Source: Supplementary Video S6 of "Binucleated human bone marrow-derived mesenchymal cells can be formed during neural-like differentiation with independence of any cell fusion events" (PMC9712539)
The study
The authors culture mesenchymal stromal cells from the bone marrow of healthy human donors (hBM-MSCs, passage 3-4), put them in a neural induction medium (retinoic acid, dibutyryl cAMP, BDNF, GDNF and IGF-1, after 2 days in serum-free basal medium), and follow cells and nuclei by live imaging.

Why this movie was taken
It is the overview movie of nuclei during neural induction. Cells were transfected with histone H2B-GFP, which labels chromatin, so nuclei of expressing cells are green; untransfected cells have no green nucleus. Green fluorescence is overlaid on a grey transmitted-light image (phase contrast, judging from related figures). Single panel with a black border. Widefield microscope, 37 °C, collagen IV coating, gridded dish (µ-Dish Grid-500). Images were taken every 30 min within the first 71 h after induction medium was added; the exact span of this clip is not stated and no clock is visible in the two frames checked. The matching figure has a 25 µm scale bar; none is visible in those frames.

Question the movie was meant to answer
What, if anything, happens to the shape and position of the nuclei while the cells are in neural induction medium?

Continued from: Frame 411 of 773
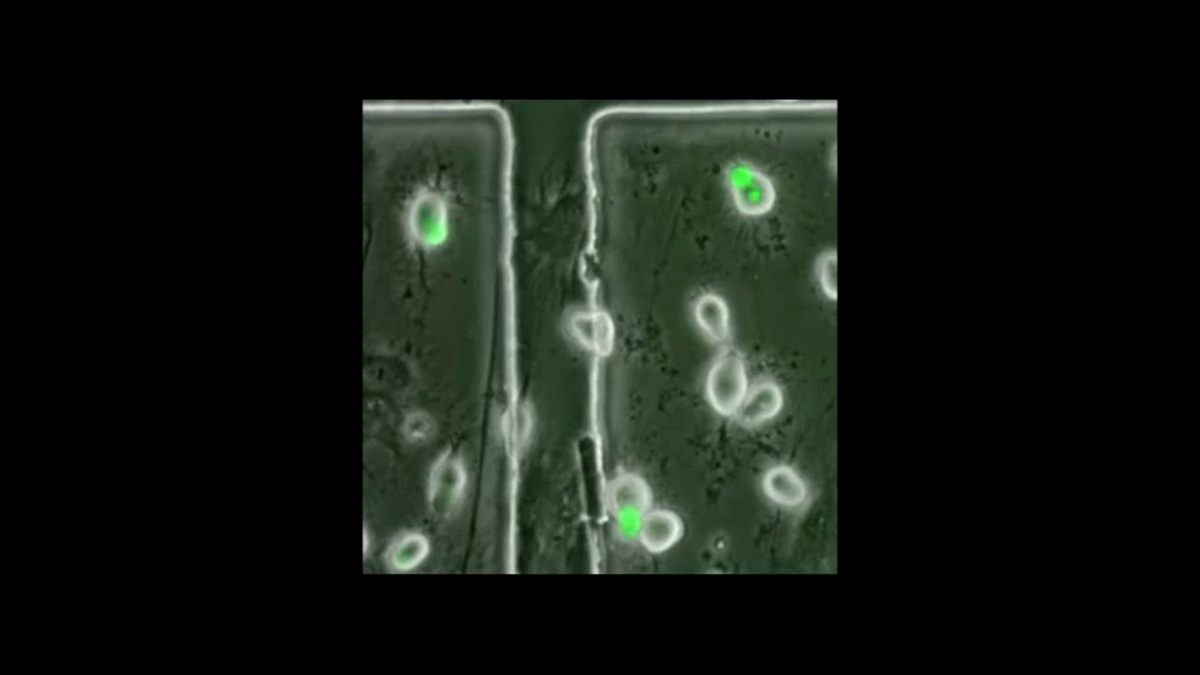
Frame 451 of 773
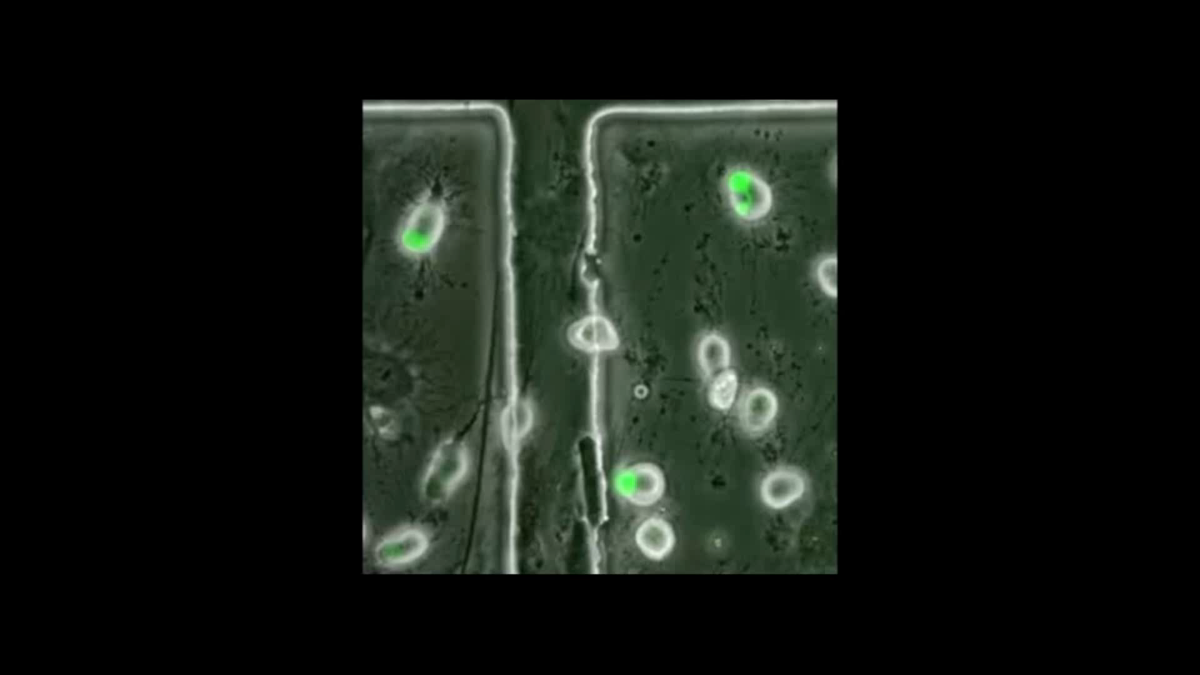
The cells now diverge: most stay rounded with mobile nuclei, but the larger unlabelled cell of the pair probably dies. It bulges and indents, then abruptly collapses into small bright lobes and finally a single shrunken, granular body. Such volume loss and blebbing fit apoptosis better than division, since no two comparable daughters emerge, but its chromatin is unlabelled. A small vesicle nearby may be shed debris. The tapered cell moves in alongside the remnant.

The central cell's nucleus first stays at its lower end and flattens there, then appears on the right and, soon after, on the left, as the cell separates from its neighbour. Such rapid reversal fits shifting cortical or motor forces, or tumbling of a weakly attached cell; the route is unsampled.

The upper-right nucleus regains a visible chromatin bridge as its inner lobe stretches along the cell edge, strengthening deformation over fragmentation. The upper-left nucleus stays near the lower end, briefly protruding, then shifts left.

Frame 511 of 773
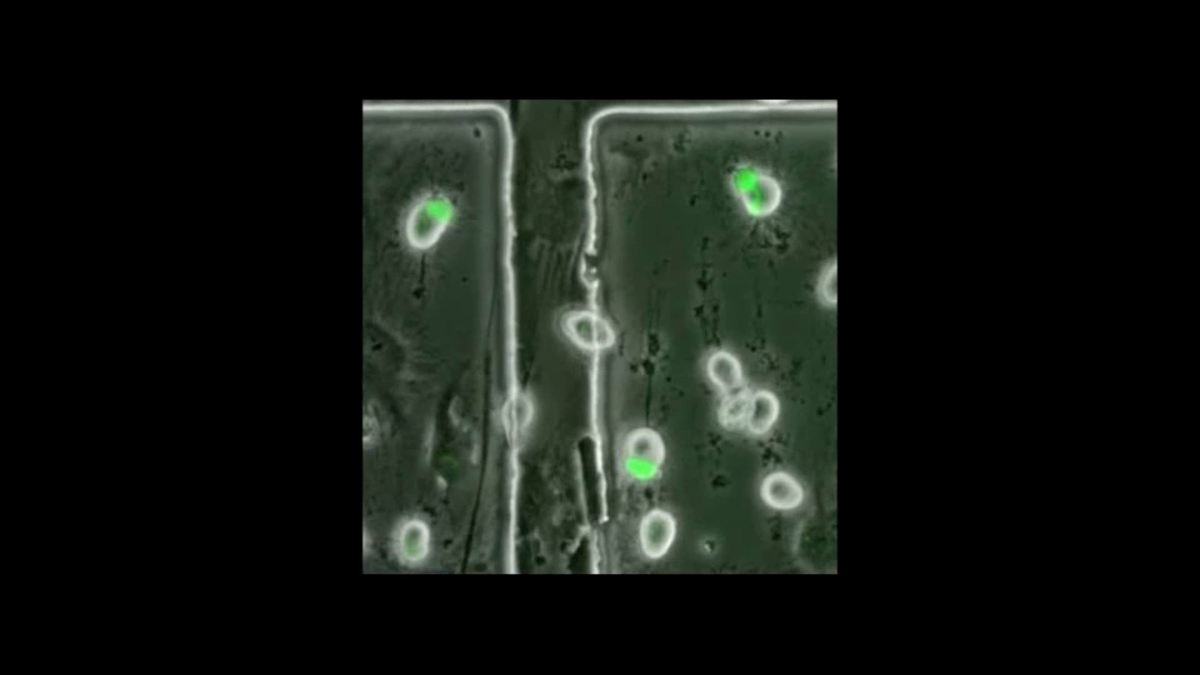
The rounded state looks reversible in at least one more cell, while nuclei in others keep moving. The weakly labelled spindle near the lower left gradually loses phase brightness, then abruptly becomes broad, faint and ragged-edged. It has probably respread by rebuilding adhesions and actin protrusions, although loss of integrity could also flatten it. Its H2B-GFP patch stays faint.

The upper-left nucleus lingers low, then passes up the left side to the top and the upper right. The arms above and below this cell stay in place until the nucleus has reached the top, and the lower one is still there at the end, so the nucleus has travelled about half-way round a body that did not turn. This is good evidence for movement inside the cell, by motors or cortical flow.

The central nucleus goes from left to top to right, back to the top, then to the bottom as a flattened cap. Over the same time its cell backs away from the lower neighbour by nearly one cell diameter, after brief contacts, retracing its earlier path; the nucleus is first ahead and then behind. The upper-right nucleus stays two-lobed and bridged, its outer lobe protruding further, so a stable deformation remains likelier than division.

The shrunken unlabelled cell swells into a paler, rounded body against both neighbours. Secondary necrosis is plausible, but recovery is possible, so its death remains unproven.

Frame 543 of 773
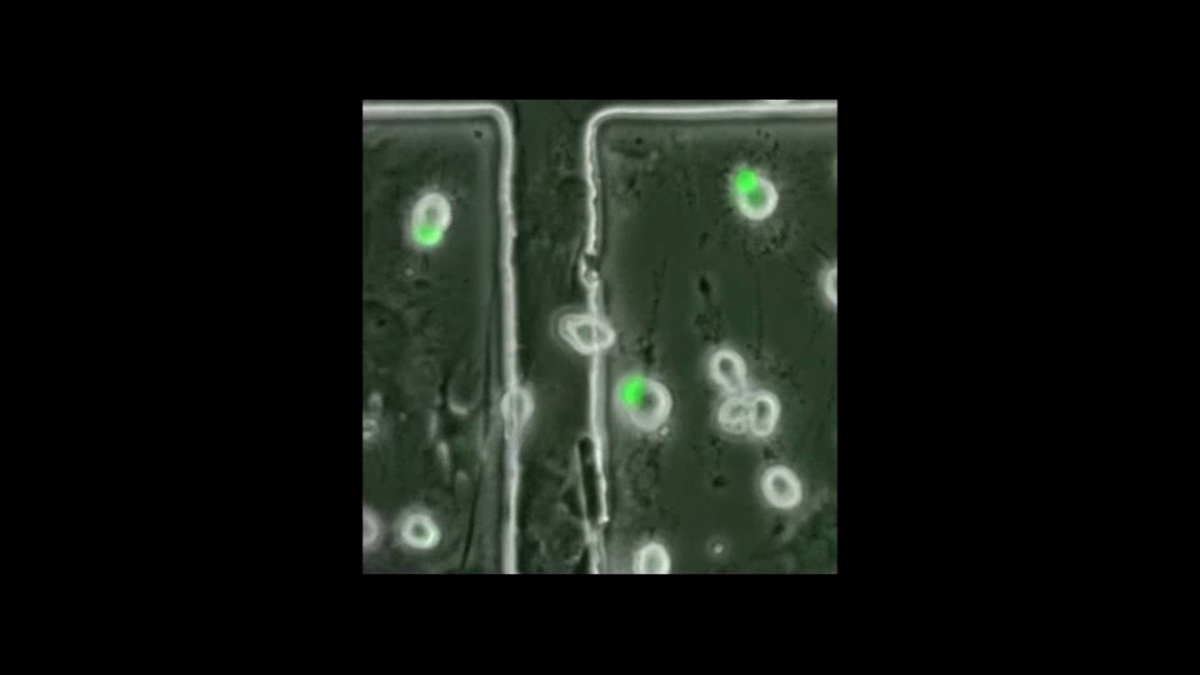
The central cell continues its return, and the order of events shows that its nucleus need not lead. The nucleus sits at the lower end while the cell elongates. The body then moves about one more cell diameter back along its old path with the nucleus still trailing, and only at the end does the nucleus appear at the upper-left front. Cortical flow could reposition both, weakening my suggestion that rear contraction drives the nucleus ahead of the cell. The lower neighbour moves away.

The upper-left nucleus steps clockwise from upper right to the bottom. With its climb up the left side just before, it has gone once round the cell in about four and a half hours, opposite in sense to its much earlier anticlockwise circuit. Its arms are now mostly gone and the outline turns with it, so pivoting could contribute to this half. The upper-right nucleus keeps its outer lobe, but the inner lobe fades, either withdrawn or shifted in depth.

The suspected dying cell stays swollen, then becomes lobed and smaller again; such volume fluctuation leaves its fate open. The respread lower-left cell shows changing finger-like, then curved edges, arguing for active reshaping rather than disintegration.

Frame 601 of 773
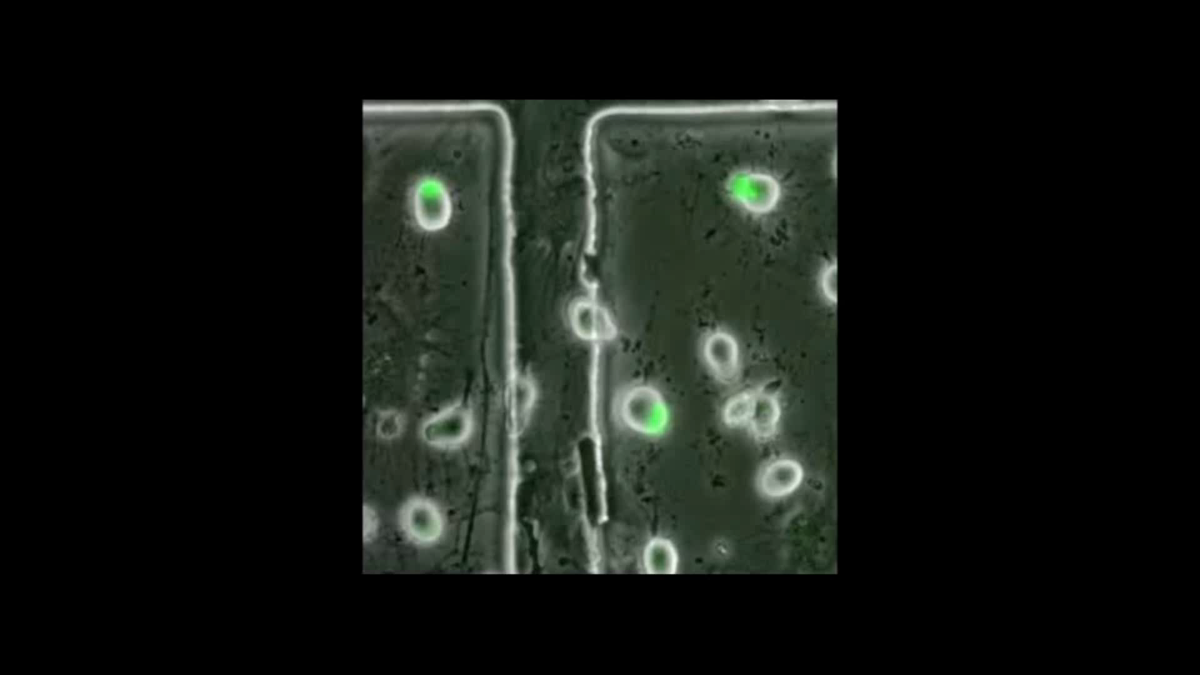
The central cell now moves its nucleus around its edge while barely migrating, so nuclear movement does not depend on net cell travel. The nucleus appears successively at upper left, upper right, lower right, bottom and lower left, about two-thirds of a clockwise turn in two hours. It is then found at the upper right, nearly opposite, and next at the lower right; a jump that large could have been made in either direction or across the cell. Cortical flow, microtubule motors or rolling on weak adhesions could drive it.

The upper-left nucleus lingers low, then abruptly appears at the upper left and settles at the top. The upper-right nucleus keeps its outer lobe while chromatin reappears deeper in the cell, so the faded inner lobe was not permanently lost.

The respread lower-left cell abruptly recontracts into a phase-bright body, then keeps changing shape. Its earlier curved edges were therefore probably retracting rather than protruding, though active reshaping still argues against disintegration. Faint green signal in other rounded cells could be weak H2B-GFP or autofluorescence.

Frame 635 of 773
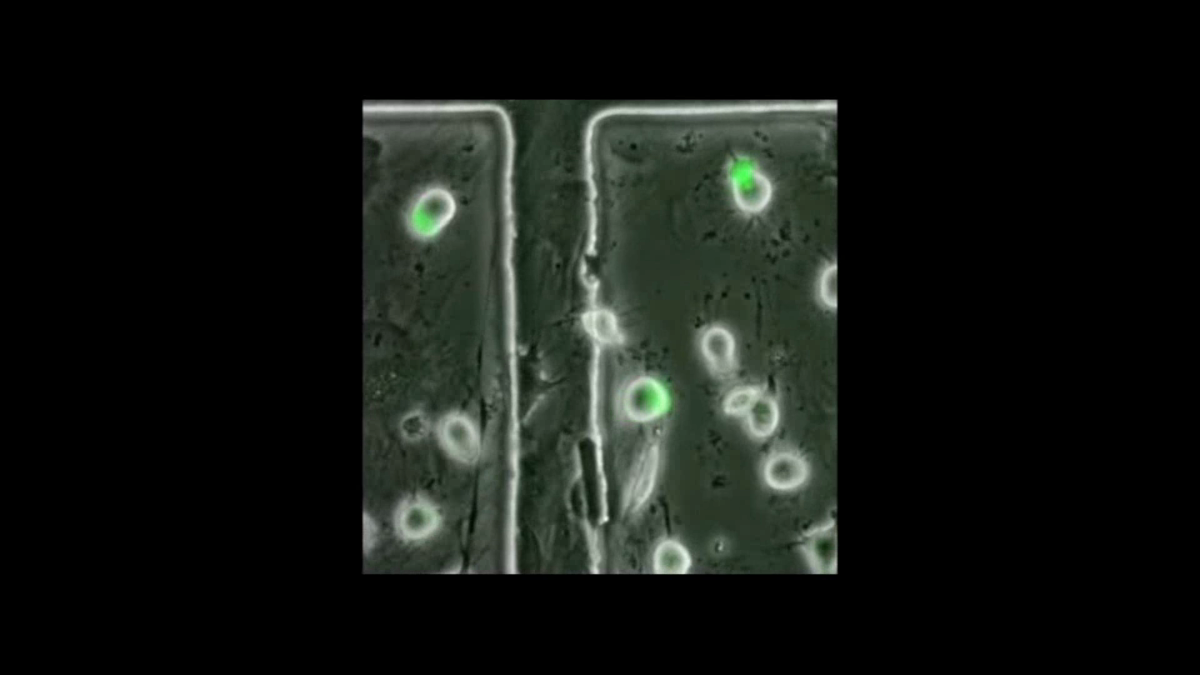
The cells are switching between rounded and spread states, while released nuclei keep changing position. The unlabelled cell on the left grid wall holds its rounded shape, then dims and flattens into a branched form with thin arms. Loss of the thick body as the arms appear suggests respreading, through renewed adhesion and actin protrusion, though these could be early neurite-like processes. The cell on the opposite wall abruptly contracts to a compact body with a small bleb, then partly lengthens. A bright, lengthwise-striped spindle also appears below the central cell within a single 30-min step; it may be a flat cell suddenly contracting or a body that has drifted in.

The central nucleus alternates between top and bottom, then appears lower left and right. These near-opposite jumps show that its earlier clockwise run is not sustained; cortical or motor forces, or tumbling, remain possible. The upper-left nucleus holds at the top, then moves anticlockwise to the lower left as its cell's long axis turns, which pivoting or a nucleus pushing out the outline would both give. The upper-right nucleus pushes its outer lobe farther out and swings toward the top, its chromatin still continuous inward, supporting deformation over division.

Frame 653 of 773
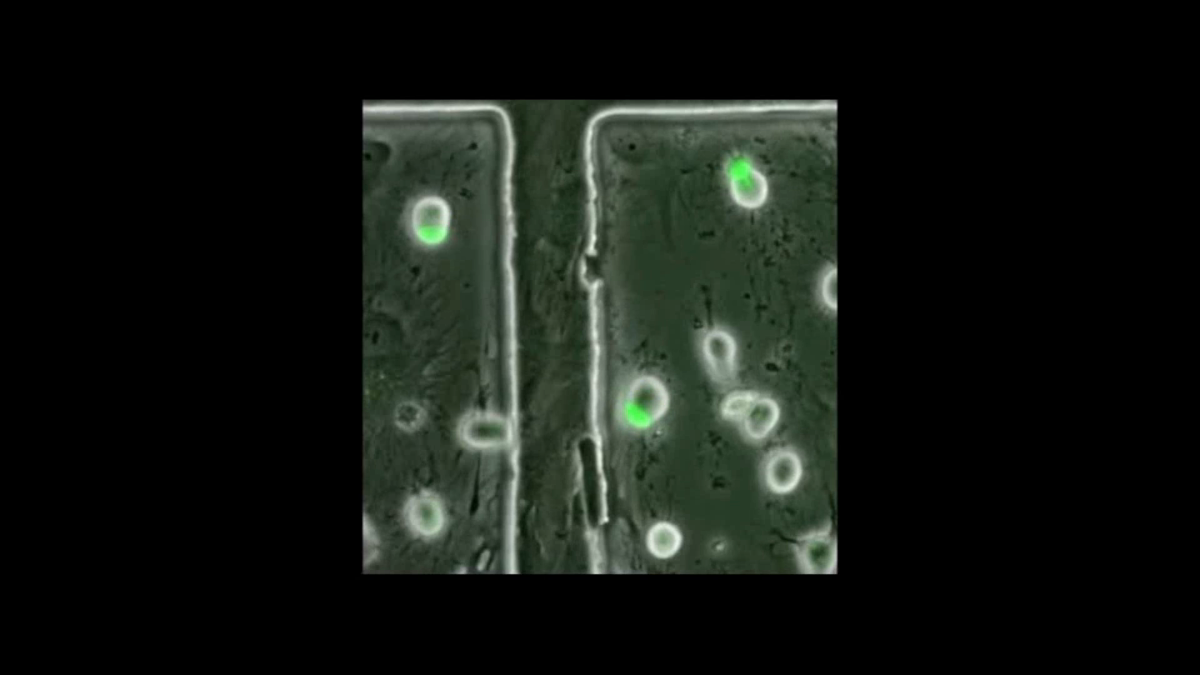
The cells remain in a changeable, weakly anchored state: unlabelled cells switch shape or vanish between exposures while labelled nuclei keep shifting. The spindle below the central cell disappears as suddenly as it came, leaving the same faint streaks and dark deposits that lay there before it. It was therefore present for only about half an hour, either as a flat cell that contracted and respread very quickly or as a drifting body, and it cannot be counted as a lasting change. The compact cell on the right grid wall rounds slightly, then is gone; flattening, detachment or departure cannot be separated. The branched cell between the walls loses its arms down to one thin strand, which then fades too, as if it has finished flattening; this weakens my suggestion of early neurite-like processes. The oval cell outside the left wall rounds, then elongates against that wall.

The central nucleus goes from the right edge to a broad, dim patch across the cell, then a compact cap at lower left. It may have passed above or beneath the cell centre, by internal forces or tumbling. The upper-left nucleus reaches the bottom as its cell turns upright, consistent with pivoting but not proof of it. The upper-right nucleus stays protruded and continuous inward, a persistent deformation.

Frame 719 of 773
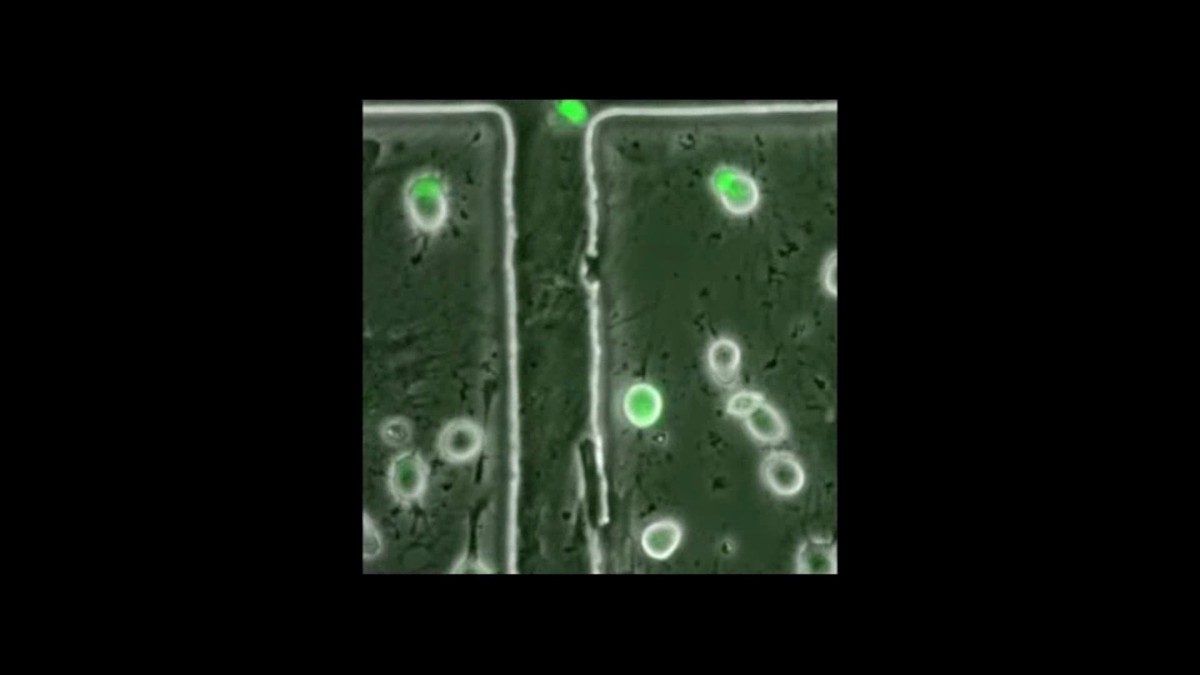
Rounded cells are still repositioning their nuclei without net travel. The central nucleus goes from its lower-left cap to a broad, dim patch, reappears at the right edge and then as a compact cap at upper right and top, and broadens again until its chromatin fills most of the round cell outline. This repeated switch fits a nucleus moving between the cell's side and its upper or lower surface, viewed end-on, through cortical or motor forces or tumbling; true swelling is less likely because it reverses.

The upper-left nucleus jumps from bottom to top between exposures, then stays near that end while the cell's long axis tilts and rights itself, consistent with pivoting. The upper-right nucleus keeps its protruding outer lobe joined to inner chromatin, so its deformation is durable.

The oval cell leaves the left wall and rounds. In the weakly labelled lower-left cell, signal gathers at its lower end, then shifts upward as the cell moves toward the small body, favouring a weakly labelled, mobile nucleus. A very bright H2B-GFP body appears abruptly at the top between the walls, beside a blurred grey one. Nothing approached it in earlier exposures, and a large out-of-focus bright body had crossed the grid corner in a single exposure near frame 161, so it is more probably a loose cell drifting past than one that crawled in.

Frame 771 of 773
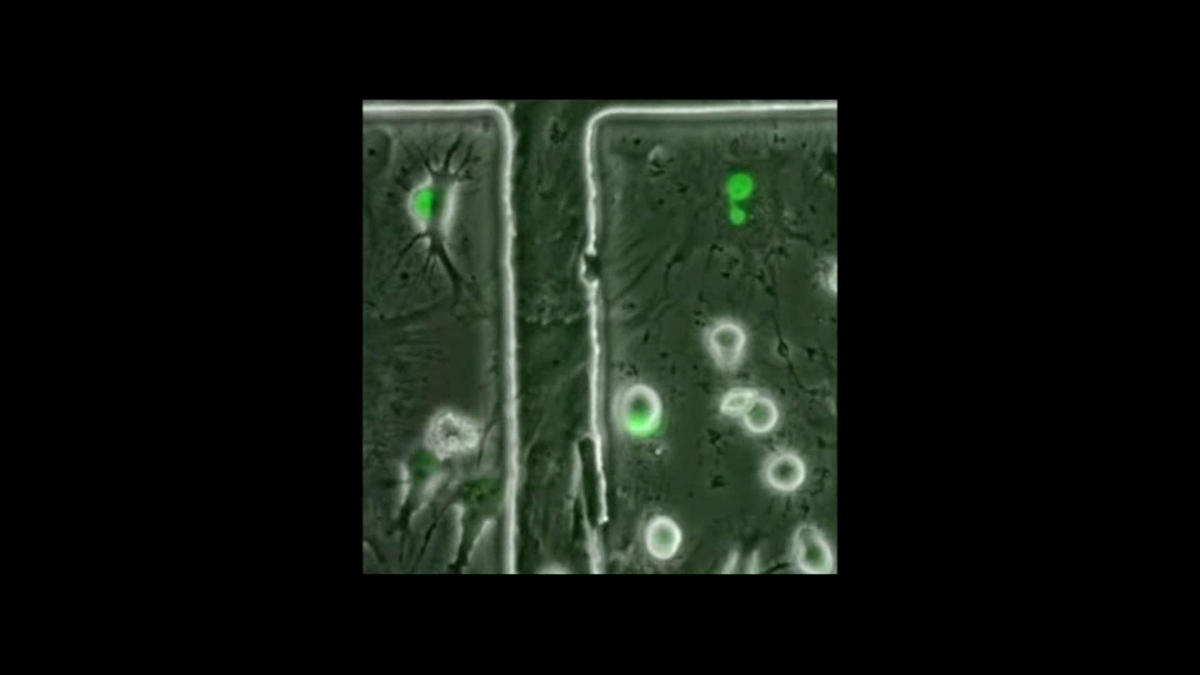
Several rounded cells now respread, and one nucleus keeps its deformity as its cell flattens. The upper-right cell loses its phase-bright body within one 30-min step, leaving branching arms that fade as the cell thins, probably through renewed adhesion and actin protrusion. Its nucleus flattens with it, its projected area rising by about two-thirds at once, and is now clearly a large and a small lobe on a thin bridge. Ongoing squeezing by a rounded cell therefore cannot alone explain this shape, but it is followed for only about two hours after spreading, so slow relaxation, lamina remodelling and restraint by internal filaments all remain possible. The unequal, still linked lobes do not suggest division.

The upper-left cell flattens more slowly and extends branched arms at both ends, which lengthen and thicken from exposure to exposure, while its nucleus shifts from top to left edge. The growing arms hold their places during that shift, so the nucleus moves within the cell. This looks like outgrowth rather than the earlier retraction, though it does not prove neural fate. The central cell stays round, and its nucleus still moves, from broad patch to the left side, then to the bottom.

The weakly labelled lower-left cell also respreads. Its neighbour, the oval cell that had spread and recontracted earlier, abruptly becomes covered in blebs at the very end, from possible apoptosis or cortical instability. The collapsed unlabelled cell of the former pair is still a small compact body, making its death likelier. The bright body between the walls is gone at the next exposure, so it was only passing. Granular green signal in a flat cell entering below may be autofluorescence.

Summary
Spread stromal cells normally keep their nuclei flat and oval through adhesions, actin and LINC-type links, and the thin shape of the cell itself. Here that support was withdrawn and, in some cells, later rebuilt. Times are movie frames; the clip holds 93 different pictures, so at 30 min each it spans about 46 h and 100 frames are roughly 6 h.

At frame 1 the three bright H2B-GFP nuclei were smooth ovals in flat cells. By about frame 93 cytoplasm was retracting and nuclei were turning. By 135 the two upper nuclei had become bent or crescent-shaped and lost 40 to 60% of their starting projected area as their cells rounded; the central cell rounded by about 243. Until about frame 719 the rounded cells' nuclei pushed out bulges and shifted between edges, or between cell edge and face, and the upper-right nucleus became lobed. Unlabelled cells changed asynchronously: one near the grid corner respread by 377, others collapsed abruptly, and one probably died at about 440. By 771 the upper-right cell had respread and the upper-left one was spreading, while the central cell stayed round.

Reduced contractility and adhesion, perhaps through cAMP, is a plausible trigger. Microtubule motors or cortical actomyosin probably moved the nuclei. None of these was labelled.

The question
Nuclei change both shape and position. They go from centred ovals (frame 1) to off-centre caps, crescents, fingers and lobed forms (161–219, 269, 411, 601). They may circle one way for hours and then the other: the upper-left nucleus went round anticlockwise at about 277–377 and clockwise at 469–543. Some of this is clearly movement inside the cell, because arms stayed in place while the nucleus passed them (upper-right cell 135–209, upper-left cell 385–511 and 735–771). For the central cell, which lacked such landmarks, tumbling is not excluded. I saw no labelled nucleus divide, so the lobes are better explained by deformation.

The movie answers clearly that change occurs, but only partly how. Depth changes and 30-min sampling hide the larger jumps. Only three nuclei were bright throughout, and without control medium or neural markers in this clip the changes cannot be tied to induction or neural fate. In a later study of the same cell type, nuclei in basal medium did not change shape, and nuclei in induced cells moved while cell projections stayed put (PMC10848534).

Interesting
1. The upper-right nucleus keeps two bridged lobes for about 2 h after its cell flattens (735–771), although its area rises by about two-thirds at once. In companion clips a bent single nucleus smoothed to an oval after respreading, whereas a two-lobed one stayed lobed. Remodelled lamina or restraining filaments could explain it; in neutrophils, microtubule dynamics are needed to sustain nuclear lobes (PMC8019731). I am confident of the shape, not the cause. Longer imaging and confocal views of lamin A/C, vimentin and tubulin would test this.

2. Nuclear movement and cell travel are separable. The central nucleus led its cell at about 311–411, trailed it on the way back (511–535), then kept moving while the cell barely travelled (543–719). I am sure of the order, unsure of the force. Imaging every minute with a cortical or mitochondrial marker, plus dynein, myosin II or LINC disruption, would separate motors, cortical flow and tumbling.

3. Thin arms form in two ways: left behind by retraction early (frames 93–135), and extended late as the upper-left cell respreads (735–771). Shape alone may therefore mislead as evidence of neurites. I am moderately sure. Faster imaging of actin and microtubules, then βIII-tubulin staining of the same gridded cells, would test it.

